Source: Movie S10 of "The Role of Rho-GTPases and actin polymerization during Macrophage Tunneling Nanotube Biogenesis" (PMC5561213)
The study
The authors use cultured mouse RAW/LR5 macrophages to study tunneling nanotubes (TNTs), thin membranous tubes connecting two cells above the substrate, and test what Rho GTPases and actin regulators do in their formation. They call extensions that are off the substrate and reach at least 8 µm during imaging "TNT-like" protrusions.

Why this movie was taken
It is the Cdc42-inhibitor condition of a set with separate vehicle (DMSO) and Rac1-inhibitor movies. Cells stably express GFP-CAAX, a plasma membrane marker. After quick attachment they were kept for 4 h in growth medium with ML-141 (10 µM), then filmed live at 37 °C with a 60x objective. Two panels show the same field: left appears to be DIC; right appears to be GFP in inverted grey, with cells darker than the bright background (the layout is judged from the frames, not stated). Images were taken every 10 s for 10 min (61 frames). No clock or scale bar is visible in the frames seen.

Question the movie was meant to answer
How do thin membrane protrusions of these macrophages behave over 10 min with the Cdc42 inhibitor present?

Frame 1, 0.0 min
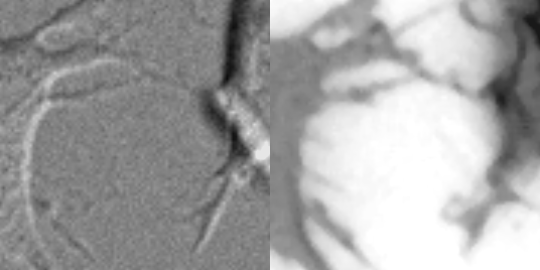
These are mouse macrophages whose plasma membranes carry GFP-CAAX, a lipid-anchored marker that reveals membrane even where a process is too thin to show much relief in DIC. Macrophages continually remodel their edges: branched actin, nucleated by Arp2/3, drives sheets and ruffles, while bundled filaments support thin protrusions. In other work, active Cdc42 recruits WASP-family proteins and some formins to promote actin assembly. ML-141 holds Cdc42 back from binding nucleotide, so the test is whether cells already treated for 4 h can still extend, keep or connect thin processes.

At the start, the cells are spread around a cell-free gap and are not bare of protrusions. One cell borders the gap with a broad, thin, smoothly arched margin, probably under tension between adhesions, and sends a few short, tapering processes inward. A fine membrane strand runs along the gap's edge toward a thicker, high-relief cell opposite, perhaps linking the two. That thicker region gives rise to a straight, tapering process, with a small membrane loop beside its base. A single frame cannot separate growing protrusions from retraction fibres, or show whether any are off the substrate, so none can yet be called TNT-like.

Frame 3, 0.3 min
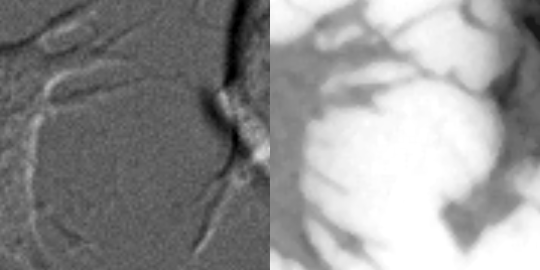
The thicker cell remodels fastest, closing the membrane loop beside the base of its straight process within about 20 s. The GFP-CAAX-lined hole shrinks, then gives way to a continuous, angular web, while the fine side branches seen in DIC draw together into one curved edge beside the main process. A small sheet or ruffle probably spread across the opening, or the loop's arms folded together. Rac1- and Arp2/3-driven branched actin is a plausible engine and need not require Cdc42, but no actin or GTPase activity is imaged here. A shift in height could also contribute to the filled appearance.

The straight process keeps nearly the same length, and the strand along the gap persists as an unbroken membrane line, so both are stable on this timescale. The short processes of the cell opposite change shape slightly without clear net growth. With inhibitor present, then, these cells still reshape membrane quickly around protrusions that persist.

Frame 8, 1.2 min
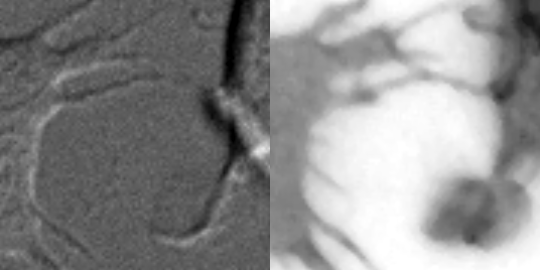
The thicker cell turns its web into a ruffle. From about 0.5 min the web broadens into a rounded veil, then gathers into folds where GFP-CAAX signal rises, as expected when several membrane layers overlap. The veil's blurred outline suggests part of it is lifting off the substrate. In DIC, the straight process bends at its tip from about 0.8 min and becomes a hooked crest, so what I called a stable process was probably the edge or a fold of this sheet.

Branched actin pushing the margin outward and upward, probably downstream of Rac1, would fit a change over tens of seconds. The curved crest could be an early macropinocytic cup, but no closure or vesicle is visible.

The broad cell opposite smooths a short spur into its upper margin, while a lower process becomes longer and straighter. The strand along the gap persists. Cdc42 inhibition therefore leaves vigorous ruffling intact here, though a ruffle is not a TNT-like protrusion.

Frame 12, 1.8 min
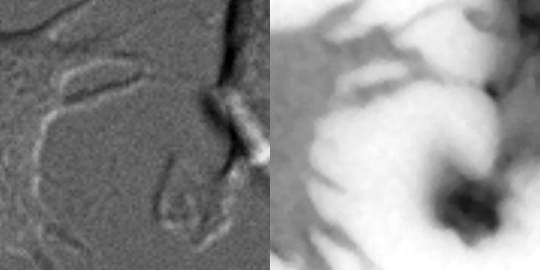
The thicker cell's ruffle is now folding in on itself faster than it spreads. From about 1.3 min its single hooked crest breaks into several edges in DIC, while GFP-CAAX signal rises in the middle and the thin lobe on its outer side withdraws almost completely. Membrane is probably being stacked into overlapping or steeper folds, as when a lifted sheet loses adhesion and falls back. Protrusion has not stopped: from about 1.5 min a blurred flap extends back toward the gap, its edge lengthening in DIC.

A paler centre ringed by stronger membrane signal at 1.3 min fits a shallow cup, but it fills by 1.5 min. A small ring-like contour at 1.8 min could be a fold or a new cup, so macropinocytosis remains unproven.

The cell opposite shortens one spur and thickens the margin beneath the slit near its upper edge. The strand remains traceable, though fainter in GFP-CAAX, through thinning or a change of focus. No long new process appears.

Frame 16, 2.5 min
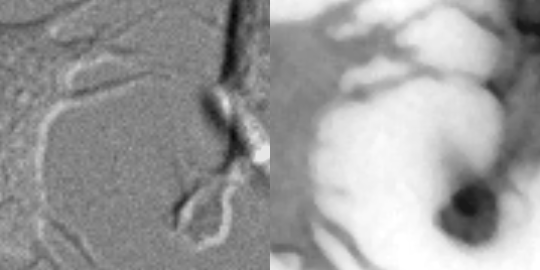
The thicker cell is compacting its ruffle into a rounded, multilayered lobe. The ragged points on its outer margin are drawn in by about 2.2 min, while GFP-CAAX concentrates into a compact spot that persists to 2.5 min, probably a steep fold or tightly packed membrane. In DIC, the small ring-like contour collapses into one short edge, favouring a fold over a stable cup; a newly internalised vesicle remains possible but unproven. The blurred flap toward the gap narrows as its DIC edge shortens, so its extension was brief. Actin turnover and membrane tension could drive this retreat, with actomyosin perhaps helping.

The opposite cell keeps a short spur on its arched margin, though it becomes fainter and tilts, and its lower process persists. The strand along the gap still appears continuous in GFP-CAAX. Beyond it, a fine diagonal strand becomes clearer between two openings, perhaps left by a withdrawing sheet rather than newly extended. These cells can therefore retain thin membrane processes while ruffles collapse under the inhibitor, but how the strands formed is unresolved.

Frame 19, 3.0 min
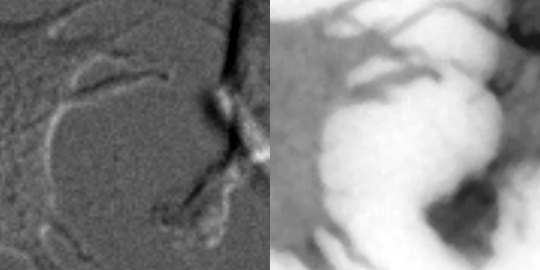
The thicker cell has switched from compacting its ruffle to spreading it again. From 2.7 min a ragged corner of the lobe pushes into the gap, and by 3.0 min a long, nearly straight margin runs back to the cell. The compact GFP-CAAX spot disperses within about 10 s; a smaller one appears nearer the base at 2.8 min, then fades. Stacked membrane is probably unfolding into the new sheet, which argues against the spot being a stable internalised vesicle. Renewed branched-actin assembly is a likely driver, but the blurred flap disappears as the sheet spreads, so part of the gain may be raised membrane settling down.

The opposite cell edges its arched margin slightly into the gap. Its process below the slit thickens and now ends in a distinct tip, while a fainter strand continues from the slit's upper side. The strand I called unbroken may therefore have been two overlapping processes, or has partly detached. The inhibited cells can still restart local protrusion, but as a sheet, not a new tube.

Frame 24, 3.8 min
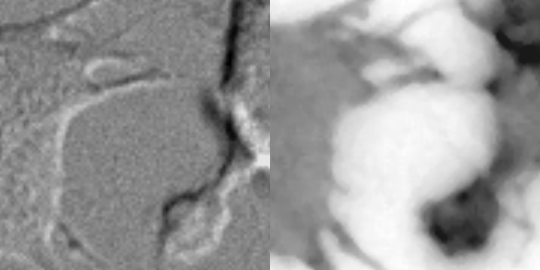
The thicker cell folds its newly spread sheet back into a ruffle. At about 3.2 min a notch splits the front into two lobes; within 10 s GFP-CAAX concentrates along the gap-facing fold, where DIC shows small looped contours. By 3.5 min the lobes have become one rounded, many-creased lobe, which then changes little except for shifting dense spots. This second round of spreading and folding within four minutes suggests cycles of branched-actin assembly followed by loss of adhesion and backward folding. The loops could be shallow cups, but none visibly closes into a vesicle.

The opposite cell advances its arched margin more slowly, in a broad front, and shortens the slit from its cell-side end, partly burying the process beneath it. That process's tip now meets the fainter strand in nearly one line, consistent with two membranes coming together, though actual joining is not resolved. The lower process shifts with the margin and looks longer in DIC. Inhibited cells here still keep fine processes, but mostly reshape by sheets and folds.

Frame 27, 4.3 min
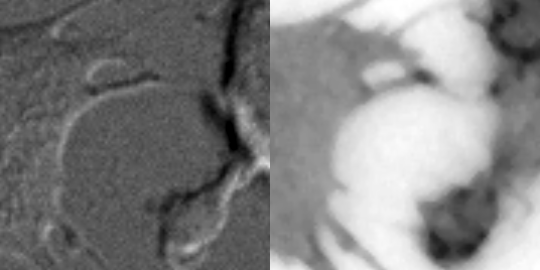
The thin process beneath the slit is giving way to a slightly shorter, blunter one. After staying almost unchanged, its outer end pulls back a little between about 4.2 and 4.3 min, GFP-CAAX gathers at the tip, and the faint membrane toward the thicker cell fades. Release of tension followed by recoil could explain this, although a focus change could also hide a thin remnant. This favours a touching or weakly attached pair of membranes over a stable connection.

The thicker cell pushes its folded lobe outward again. GFP-CAAX moves from scattered spots to the outer rim around a paler centre by 4.0 min, suggesting a raised rim or shallow cup. New dense patches then appear nearer the base, with no visible closure.

Two fine membrane lines show in the gap at 4.2 min. The longer spans from near the slit process to the thicker cell and has a faint DIC line along it, so it is a real strand, but it is gone 10 s later, moved or out of focus. The other is a short streak off the outer side of the lobe, still visible as a stub at 4.3 min. Neither lasts long enough to call a connection. The opposite cell rounds its angular margin, and its lower process becomes thicker and more looped.

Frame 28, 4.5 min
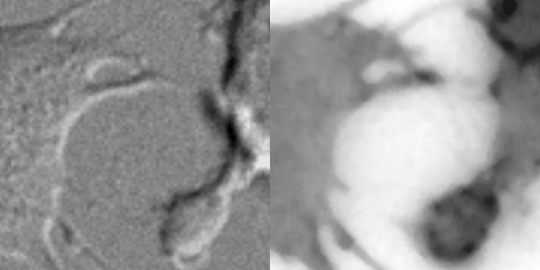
The thicker cell is rounding up its folded lobe rather than extending it further. The lobe's angular gap-facing corner becomes a smooth curve, and GFP-CAAX shifts from the outer rim toward several patches, the strongest near the base. Membrane has probably slid or refolded as the raised rim relaxed, which weakens the case for a lasting cup. Membrane tension and actin turnover could do this within 10-20 s. In DIC, the outline changes little apart from a small looped crest at the far tip.

The opposite cell narrows its slit, mainly at the end nearer the process tip, as if its margin were spreading over or sealing the opening. The blunt process beneath stays put, so its recoil has stopped. A diffuse, faint GFP-CAAX band still spans from its tip toward the thicker cell, so my earlier suggestion of detachment is less secure: a thin or out-of-focus link could remain. The diagonal strand beyond the slit also persists, while no new long process appears.

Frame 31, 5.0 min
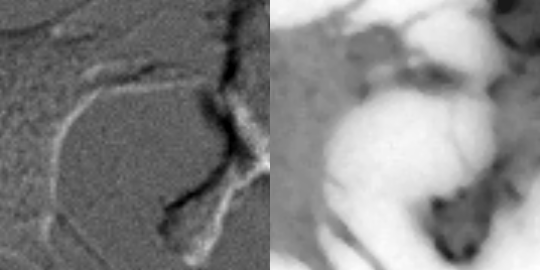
The opposite cell has reversed the recoil of its process beneath the slit, pushing it back out toward the thicker cell. From 4.7 min its GFP-CAAX-rich end broadens and moves outward, and by 5.0 min the DIC edge nearly reaches the thicker cell while membrane largely fills the slit. Its width suggests a small sheet or fold, probably driven by branched actin, rather than a thin tube. The faint bridge ahead of it persists, still without proof of joining. Below it, the cell's arched margin draws back slightly and the looped lower process straightens, consistent with tension.

A faint veil or line lies along the thicker cell's gap-facing side from 4.7 min, and at 5.0 min a fine membrane line crosses the gap there, in the same region as the strand at 4.2 min. It may be one raised strand or veil edge moving through focus, rather than a new process each time.

The thicker cell's rounded lobe becomes angular, with straighter DIC edges, and GFP-CAAX gathers at its far tip as membrane is refolded again. By 4.8 min a short, pointed arm of fainter membrane stands on the outer side of the lobe, where the streak and stub lay earlier; it points into the gap but does not lengthen by 5.0 min.

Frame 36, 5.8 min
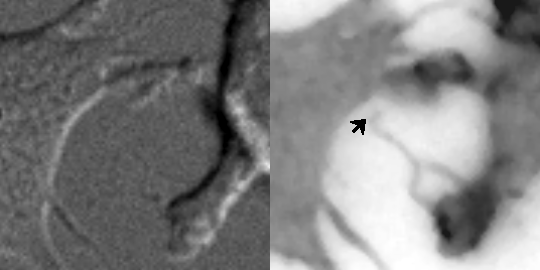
The thicker cell now puts a long, thin process across the gap, the first clear candidate for a TNT-like protrusion in this movie, and it does so with Cdc42 inhibited. It grows from the pointed arm already standing beside the lobe. From 5.2 min the arm lengthens within a faint GFP-CAAX veil, and the authors' arrow follows its barely visible front. At 5.5 min a small membrane spot already lies close to the opposite cell's margin, while most of the shaft behind it is out of sight; by 5.7 min a distinct strand joins the two. It then bows and darkens.

A faint DIC line follows the strand at 5.7 and 5.8 min, so this is a thin process close to the focal plane, but its height above the substrate cannot be read from that. Contact is unresolved.

Its forked base encloses a small opening, so it probably arose partly from the veil's edge or folds, with actin assembly a possible driver. Because the tip shows before the shaft, some of the apparent growth is probably the strand entering focus, and the true extension speed is uncertain. The fine line at 5.0 min vanished within 10 s, so it was not a stable tube at that focus.

Meanwhile, the opposite cell gathers its blunt process into a dense, ruffle-like fold.

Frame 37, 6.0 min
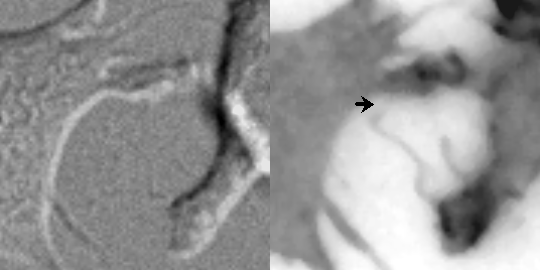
The thicker cell's long process loses its side support while the process itself holds. The short arm that joined it to the lobe, closing the small opening at its base, now stands as a separate hooked projection with a free end, so that membrane bridge has probably parted or slid off under tension and sprung aside. This supports a partly veil-derived origin: a thinning sheet would leave strands at its edges, although actin-driven extension is not excluded.

The long process hardly extends. Its fuzzy tip lies beside the opposite cell's margin, within a faint GFP-CAAX haze, so it has stalled, touched or moved out of focus there; neither contact nor membrane fusion can be shown. A faint DIC line still runs along it, as expected for a very thin process near the focal plane.

The opposite cell unpacks its ruffle, GFP-CAAX separating into a spot and a curved fold, while a smoother DIC edge forms along the gap. The thicker cell's lobe also loses a dense patch at its gap-facing edge and has been shrinking since about 5.3 min. Both cells keep remodelling under the inhibitor.

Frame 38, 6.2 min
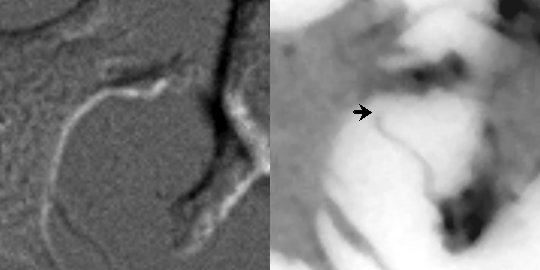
The thicker cell has taken back the hooked projection within about 10 s, while its long process remains. Where the hook stood free, the gap is now clear. A dense GFP-CAAX patch and a blurred membrane band have appeared along the cell's nearby side, so the hook probably folded or retracted into that margin. Membrane tension and actin turnover could do this so quickly, although part of the hook may have left the focal plane. Losing one strand while its neighbour stays suggests that the two differ in tension or support.

The long process becomes a finer, cleaner line, and its tip curves toward the opposite cell without clear extension. Only a slightly paler band, still hazy compared with the open gap, separates the tip from that cell's margin, so a faint or out-of-focus link there remains possible and a free end is not shown.

The opposite cell packs its curved fold into a more compact ruffle with two dense spots, and a small DIC crest sharpens at its gap-facing edge.

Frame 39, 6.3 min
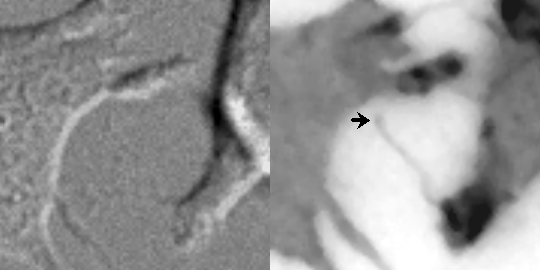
The thicker cell's long process is being drawn straighter as the lobe at its base withdraws. Its bends flatten over the outer part, with one curve left near the base, while the tip stays almost in place. The lobe's footprint has fallen by about 30% since 5.3 min, so the base is pulling away from a nearly stationary tip. That geometry fits a process held at or near the opposite cell and pulled taut, although stiffening from within, perhaps by bundled actin, is not excluded.

The tip ends as a small, blunt GFP-CAAX swelling. The band between it and the opposite cell's margin is a little paler but still hazy, so whether the tip is free or attached through thin membrane remains open.

The opposite cell opens its compact ruffle into a rounded, paler pocket edged by dense membrane, while its jagged DIC crest smooths into one edge. This could be a shallow cup, but closure is not visible. Farther back, GFP-CAAX gathers at another margin, probably a new fold. The thicker cell's nearby side patch shrinks to a small spot, consistent with the retracted hook's membrane being absorbed.

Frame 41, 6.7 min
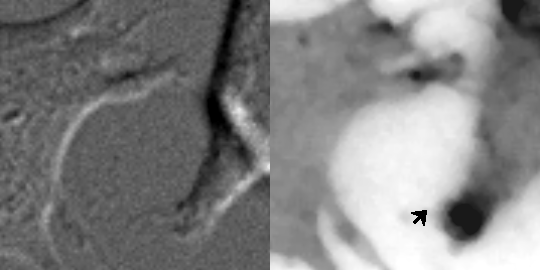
The thicker cell abruptly retracts its long process. At 6.5 min the process still spans most of the gap as a nearly straight line; 10 s later that line is gone. A faint DIC strand about half as long instead runs from the lobe's tip in a different direction, toward the opposite cell's lower process, with a faint GFP-CAAX spot on its outer part. The authors' arrow sits on this stump, so they too read it as retraction. Both shortening and swinging aside within 10 s suggest that the tip let go and the process recoiled, though no single frame shows the release. The preceding straightening, with the tip steady and the lobe withdrawing, was then probably tension building. As a distinct strand it lasted just under a minute.

At the same moment, GFP-CAAX in the lobe gathers from an irregular patch into one compact, rounded mass. The area of dense membrane does not grow, so this is probably mostly refolding, with the retrieved process adding little.

The opposite cell lets one of its two dense ruffle spots fade and smooths its gap-facing margin, suggesting that its fold is flattening. With Cdc42 inhibited, a long process can form here but does not persist.

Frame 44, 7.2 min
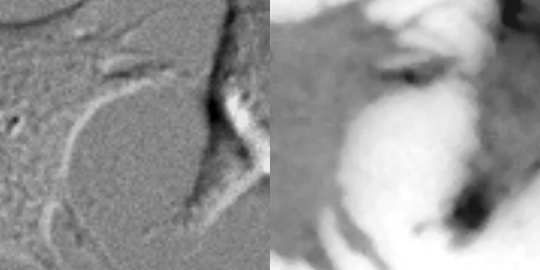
The thicker cell unpacks its membrane mass and keeps a short process at the lobe's tip, probably what is left of the long one. The smooth, rounded GFP-CAAX mass turns ragged within about 10 s and spreads back along the lobe toward the cell body, so it was probably a temporary fold rather than a stable vesicle. The stump is not distinct at 6.8 min, but by 7.0 min a small hooked process with a thin DIC edge reaches into the gap from the same place and persists at 7.2 min. It may be the stump curling back into focus, a strand left by the unfolding membrane, or a new actin-driven extension; it is far shorter than the lost process. No process crosses the gap again, which strengthens the retraction reading.

The opposite cell advances its arched margin slowly into the gap. Its blunt process beneath the slit loses its distinct rounded end and tapers, so that ruffle is flattening. Cdc42-inhibited cells thus keep small protrusions while larger ones are dismantled.

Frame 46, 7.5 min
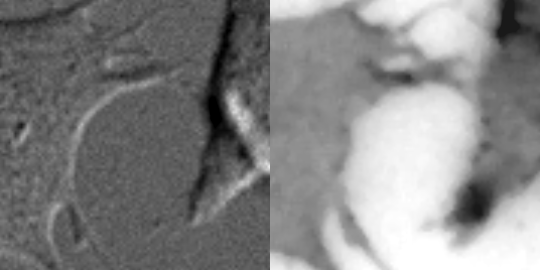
The thicker cell is shortening its hooked process rather than building it into a longer one, but has not lost it. At 7.3 min the hook keeps a small GFP-CAAX-rich end while its stalk looks faint; by 7.5 min the end has moved closer to the lobe and dimmed, though it still stands out from the gap and a fine DIC line runs beside it. Membrane tension probably drew it in as its actin support turned over, though tilting partly out of focus could look similar.

The same cell rounds its lobe's ragged membrane mass into an oval by 7.3 min, then lets it loosen slightly. Small GFP-CAAX spots appear along its gap-facing side at 7.5 min, perhaps tiny ruffles or stubs; a single frame cannot distinguish them from vesicles near the edge.

The opposite cell keeps advancing its arched margin into the gap. Faint membrane now more clearly borders the slit's far side and spans from the tapering process toward the thicker cell, consistent with a spreading sheet, but joining is unproven. Cdc42-inhibited cells here keep short protrusions without lengthening them.

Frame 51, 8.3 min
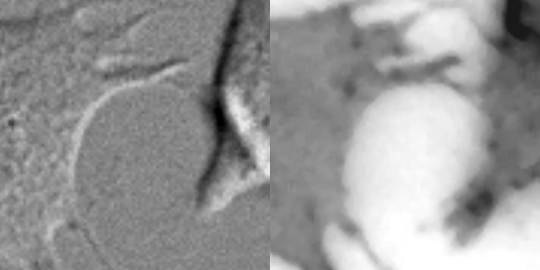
The opposite cell lengthens its process beneath the slit while the thicker cell draws back, so the two no longer move together. By 7.7 min the process has forked. One arm follows the faint bridging membrane along the gap; the other angles into the opening and, by 8.3 min, has a distinct GFP-CAAX end and a longer DIC edge. The bridge stays pale, so joining remains unproven. A dense spot at the process's base at 7.8-8.0 min then disperses, suggesting membrane from a fold fed the extension, probably with local actin assembly.

The thicker cell rounds its membrane mass until about 7.8 min, then unpacks it: the dense area falls by about 40% by 8.3 min, while the lobe's whole footprint shrinks by only about a tenth, continuing a slow withdrawal. Because the cell opposite holds its arch, stage drift is unlikely; adhesion loss and actomyosin pulling could explain the retreat. The faint end of its short hook persists beside the lobe throughout.

The opposite cell's lower process becomes shorter and fainter. Small GFP-CAAX spots in its sheet at 8.2-8.3 min could be vesicles or tiny ruffles. No long process returns.

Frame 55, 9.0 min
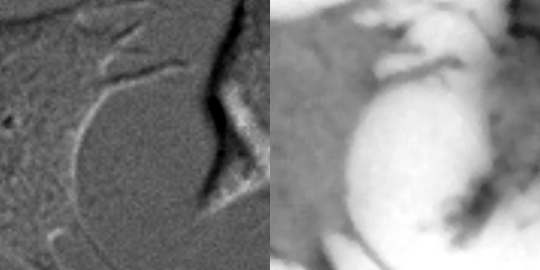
The opposite cell is withdrawing the thin sheet around its process beneath the slit, leaving the process as a narrower strand between two openings. Mostly between 8.5 and 8.7 min, its fuzzy GFP-CAAX band becomes a clean line; the DIC edges draw together, and the slit then widens toward the cell. Because the tip barely moves, this looks like strand formation by sheet retreat, as in a retraction fibre, rather than elongation. Some of the lengthening I reported earlier may likewise have been exposure.

The arm following the bridge shrinks to a short stub, and the membrane toward the thicker cell pales, especially after 8.7 min. The link has probably thinned or separated, although a raised remnant could be out of focus.

The thicker cell narrows its lobe without putting out a new long process. The opposite cell's lower process persists as a fine line beside the gap. Under Cdc42 inhibition, then, thin strands can arise or persist as sheets withdraw, which need not involve actin-driven tube growth.

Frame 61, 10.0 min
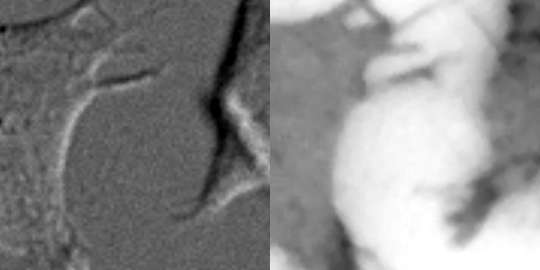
The opposite cell closes the opening beside its lower process and engulfs the base of that process in a rising ruffle. Membrane spreads out from the cell into the wedge-shaped opening, mainly between 9.2 and 9.5 min. GFP-CAAX then gathers into a dense spot at the process's base and, by 10.0 min, a thicker band, while DIC shows a ragged new crest at 9.7-10.0 min. A faint outer end of the process still projects past the band, so it is partly buried, not wholly withdrawn. Above it, the arched margin retreats, and the process beneath the slit shortens because its tip withdraws farther than its base. Loss of adhesion, with actomyosin pulling, could explain both; that process thus outlasted the sheet around it only briefly as a long strand.

The thicker cell loses the last trace of its short hook just after 9.0 min, then restarts protrusion: its lobe's tip curls into the gap from 9.7 min, and a faint GFP-CAAX veil spreads from 9.8 min and ends in a fine line by 10.0 min, resembling the stage before the earlier long process.

At the movie's end, the inhibited cells still reshape membrane vigorously, but the one clear long candidate was short-lived. One field cannot say whether Cdc42 inhibition caused that.

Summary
Macrophages reshape their edges by balancing actin-driven protrusion against membrane tension, adhesion loss and actomyosin pulling. Here GFP-CAAX reports only membrane, so those forces are inferred. With Cdc42 inhibited, the thicker cell repeatedly spread sheets and folded them into dense ruffles: it ruffled by 1.2 min, compacted by 2.5 min, spread again by 3.0 min and refolded by 3.8 min. Its lobe grew until about 4.3 min, then shrank steadily from about 5.3 min to roughly a third of its largest footprint by 9.0 min. From a pointed arm beside the lobe, present by 4.8 min, one long, thin process extended from 5.2 min. Its tip was near the opposite cell by 5.5 min and the whole strand distinct by 5.7 min. The tip then stayed put while the lobe withdrew and the process was drawn straight by 6.5 min. At 6.7 min only a stump about half as long remained, swung aside. A short hook at the same place, probably what was left of it, shortened and persisted faintly until 9.0 min.

The opposite cell advanced its margin until about 8.5 min, then retreated. Its process beneath the slit recoiled slightly at 4.3 min, folded into a ruffle at 5.8 min, and re-emerged as a narrow strand by 9.0 min, partly because the surrounding sheet withdrew. A ruffle largely buried its lower process by 10.0 min.

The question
Partly answered. In this field, thin protrusions still form after 4 h in ML-141, but most are short, or are exposed or reabsorbed as sheets move. The one clear long candidate stays distinct for just under a minute (5.7–6.5 min), has no proven contact with the opposite cell, and retracts. Shorter processes last longer but change shape. Without a scale bar or height information, the 8 µm and off-substrate criteria cannot be checked. In the matching vehicle movie, one process crosses to a neighbour by about 2–3 min and still spans the gap for over five minutes; in the Rac1-inhibitor movie, one grows at about 4.5 min and is gone by 7.5 min. The shorter life here therefore fits a loss of stability, but one field per condition shows neither frequency nor Cdc42 dependence, and Cdc42 activity was not imaged. Other work warns against a simple rule: in neuronal CAD cells, dominant-negative Cdc42 increased TNTs [PMC5180355].

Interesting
First, the long process grew from an arm beside a thinning veil, with a forked base at 5.8 min. Some TNT-like protrusions may begin as edges or folds of raised sheets. I am moderately confident of the association, but not of the mechanism, because the tip came into view before the shaft. Fast three-dimensional imaging of membrane and F-actin could separate veil thinning from tip growth and from focus.

Second, the process straightened between a steady tip and a withdrawing lobe, then became a half-length stump pointing elsewhere within 10 s. Tension may have built until the tip let go. I am fairly confident of the recoil and less so of tip attachment, since haze hides that end. Sub-second imaging and tension probes could test it. The dense membrane that gathered in the lobe did not grow in area, so ruffles as a store for recovered membrane is only a guess.

Third, sheets spread and folded repeatedly while Cdc42 was inhibited, suggesting that Rac1 and Arp2/3 may suffice for ruffling. In fibroblasts lacking Rac, lamellipodia were restored by Rac proteins but not by Cdc42 [PMC3817791]. I am confident of the remodelling, less so of its independence from Cdc42. Activity biosensors, Cdc42 knockout and acute Arp2/3 inhibition would test it; fluorescent dextran would show whether cup-like folds take up fluid.

